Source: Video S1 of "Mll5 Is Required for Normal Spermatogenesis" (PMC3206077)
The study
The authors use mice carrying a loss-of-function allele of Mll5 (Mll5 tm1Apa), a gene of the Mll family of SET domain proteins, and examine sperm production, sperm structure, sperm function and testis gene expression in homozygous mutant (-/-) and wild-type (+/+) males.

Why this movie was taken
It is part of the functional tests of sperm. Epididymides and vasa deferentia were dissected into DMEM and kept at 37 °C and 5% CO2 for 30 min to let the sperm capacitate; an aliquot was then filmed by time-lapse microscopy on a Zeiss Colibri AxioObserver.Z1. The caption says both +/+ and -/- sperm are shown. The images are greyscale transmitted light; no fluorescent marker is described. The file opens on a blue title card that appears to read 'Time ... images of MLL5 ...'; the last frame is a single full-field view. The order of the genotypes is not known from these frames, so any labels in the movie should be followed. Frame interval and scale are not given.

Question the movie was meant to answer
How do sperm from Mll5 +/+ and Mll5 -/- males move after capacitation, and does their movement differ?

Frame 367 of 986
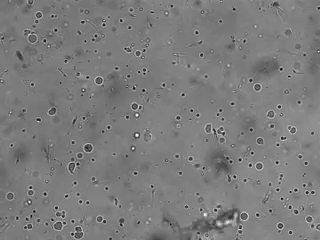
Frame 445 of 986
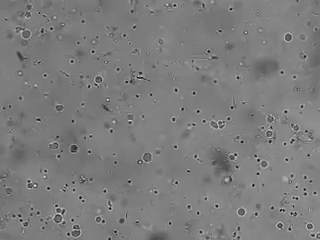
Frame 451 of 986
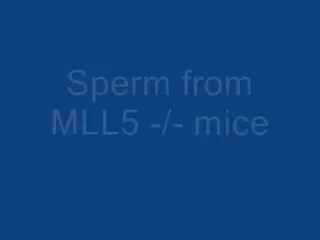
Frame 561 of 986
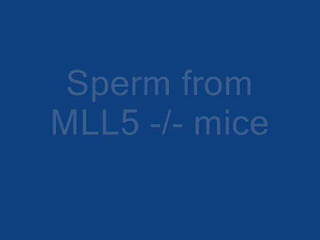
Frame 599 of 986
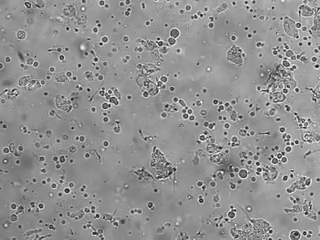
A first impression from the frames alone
Wild-type groups align and travel; mutant clumps mostly radiate and stay. Seen: several +/+ groups cross the field heads first, while most -/- clumps point their processes in many directions and turn or reshape with little travel. Established: thrust from aligned tails adds, and from radial tails largely cancels. Inference: loss of MLL5 might change head-to-head adhesion, head shape or tail alignment, and so the geometry of aggregates as well as single-cell motor strength. Low sperm density or debris acting as nuclei for clumps could produce the same contrast.

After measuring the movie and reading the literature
Normal sperm clumps travel; few mutant clumps do
In one film, four clearly followed clumps of normal mouse sperm moved, while the four recognisable clumps of Mll5-lacking sperm stayed in place; tail alignment could not be shown to differ, and weak swimming plus clinging to debris may be enough to explain it.

Three things count against the finding and come first. Tail alignment could not be measured: my score overlapped between genotypes, sat near random windows and passed no positive control. My automatic tracker failed on wild-type groups that plainly move (W1 50 px against 149 px by hand, W4 1.4 against 107), so its near-zero values for mutant clumps prove nothing alone. And one wild-type group, W3, stalled for about 56 frames with splayed tails before moving on.

What remains is seen by eye. Wild-type sperm gather into swimming groups. Of five that I followed by hand, four have secure identity and all four move; two make long runs, 149 px in 66 file frames and 107 px in 30, pushing round cells. Of eight mutant objects only four are recognisable sperm clumps, and 0 of 4 travel in fixed crops over about 205 frames. One mutant single sperm swam 52 px in 60 frames, so progress is visible in the mutant clip when it happens. Drift was at most about 1 px.

Alignment has exceptions by eye in both genotypes: the big wild-type group became nearly round and rotated while advancing, and a mutant clump with tails often to one side stayed where it was.

The cause is untested. My preferred inference is that mutant sperm make little progress and their clumps are held by debris: three of the four lie on or beside stationary material, and dark particles are two to three times more numerous in the frames sampled. The authors already report slower, mostly side-to-side movement in this video. Changed group geometry is possible, since 58% of mutant heads are abnormal against 12% and electron micrographs show acrosome and cytoplasm defects, but nothing here requires it.

There is one wild-type field, two mutant fields, no animal identity, scale or frame interval. The wild-type image changes faster as a whole (self-correlation 0.68 against 0.96 at four file frames), which compression, stirring or a longer interval could cause.

Nearest in print, Immler and colleagues describe motile groups of 3-30 house mouse sperm, and in Peromyscus star-shaped aggregates are slow because thrust cancels. New here is only the failure of four mutant clumps to travel, a likely corollary of the reported motility defect. Washed, density-matched, mixed-genotype sperm filmed at known frame rate would decide it.

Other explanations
1. Loss of Mll5 changes aggregate geometry through head shape or adhesion, so thrust cancels. For: 58% against 12% abnormal heads; acrosome detachment and excess cytoplasm on heads; star-shaped aggregates are slow in Peromyscus. Against: counterexamples by eye in both genotypes. The coherence score is uninformative either way. Only four -/- clumps. About 10%.
2. Different acquisition interval or chamber depth. For: no timing given; the whole +/+ image changes faster (self-correlation at 4 file frames 0.68 against 0.96 and 0.96). Against: compression and stirring also lower it; similar share of changed frames, which does not fix real time; a -/- single sperm matches the slower +/+ groups. About 10% as main cause.
3. Choice of field or variation between males. For: one +/+ and two -/- fields, no animal identity; non-motile fraction 47.7 +/- 26.0% in -/-. Against: both -/- fields agree. About 10%.

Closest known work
Nearest: PMC1764683 (opened in passages; Immler 2007): house mouse sperm form groups of 3-30 attached by heads and flagella, swimming more slowly than single sperm (112 against 149 um/s). Same: travelling +/+ groups. Differs: no mutant.
PMC4123693 (opened in passages; Peromyscus): asymmetric aggregates travel, star-shaped ones are slow because velocities cancel. Same: the proposed mechanism. Differs: genus, no mutant.
PMC3206077 (opened, source): same video, slower side-to-side -/- sperm; no group passage found.
PMC8471468 (abstract only, not opened): hook shape and aggregation in Peromyscus.
Left as new: only that, in this film, Mll5 -/- clumps (0 of 4) do not travel. No paper on Mll5 or another mouse mutant and group geometry appeared in checks (titles and openings only).

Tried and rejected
Template matching as an objective tracker: failed its control on +/+ W1 and W4, raw and background-subtracted, so travel rests on hand-read positions and fixed crops, read with genotype known. Structure-tensor coherence: close to random windows, no positive control passed. Moving-blob counts per frame (97, 82, 101): dominated by compression and drifting cells, so motile density was not matched. Time-coded maps: swamped by compression noise in +/+. Absolute speeds: no scale or interval.

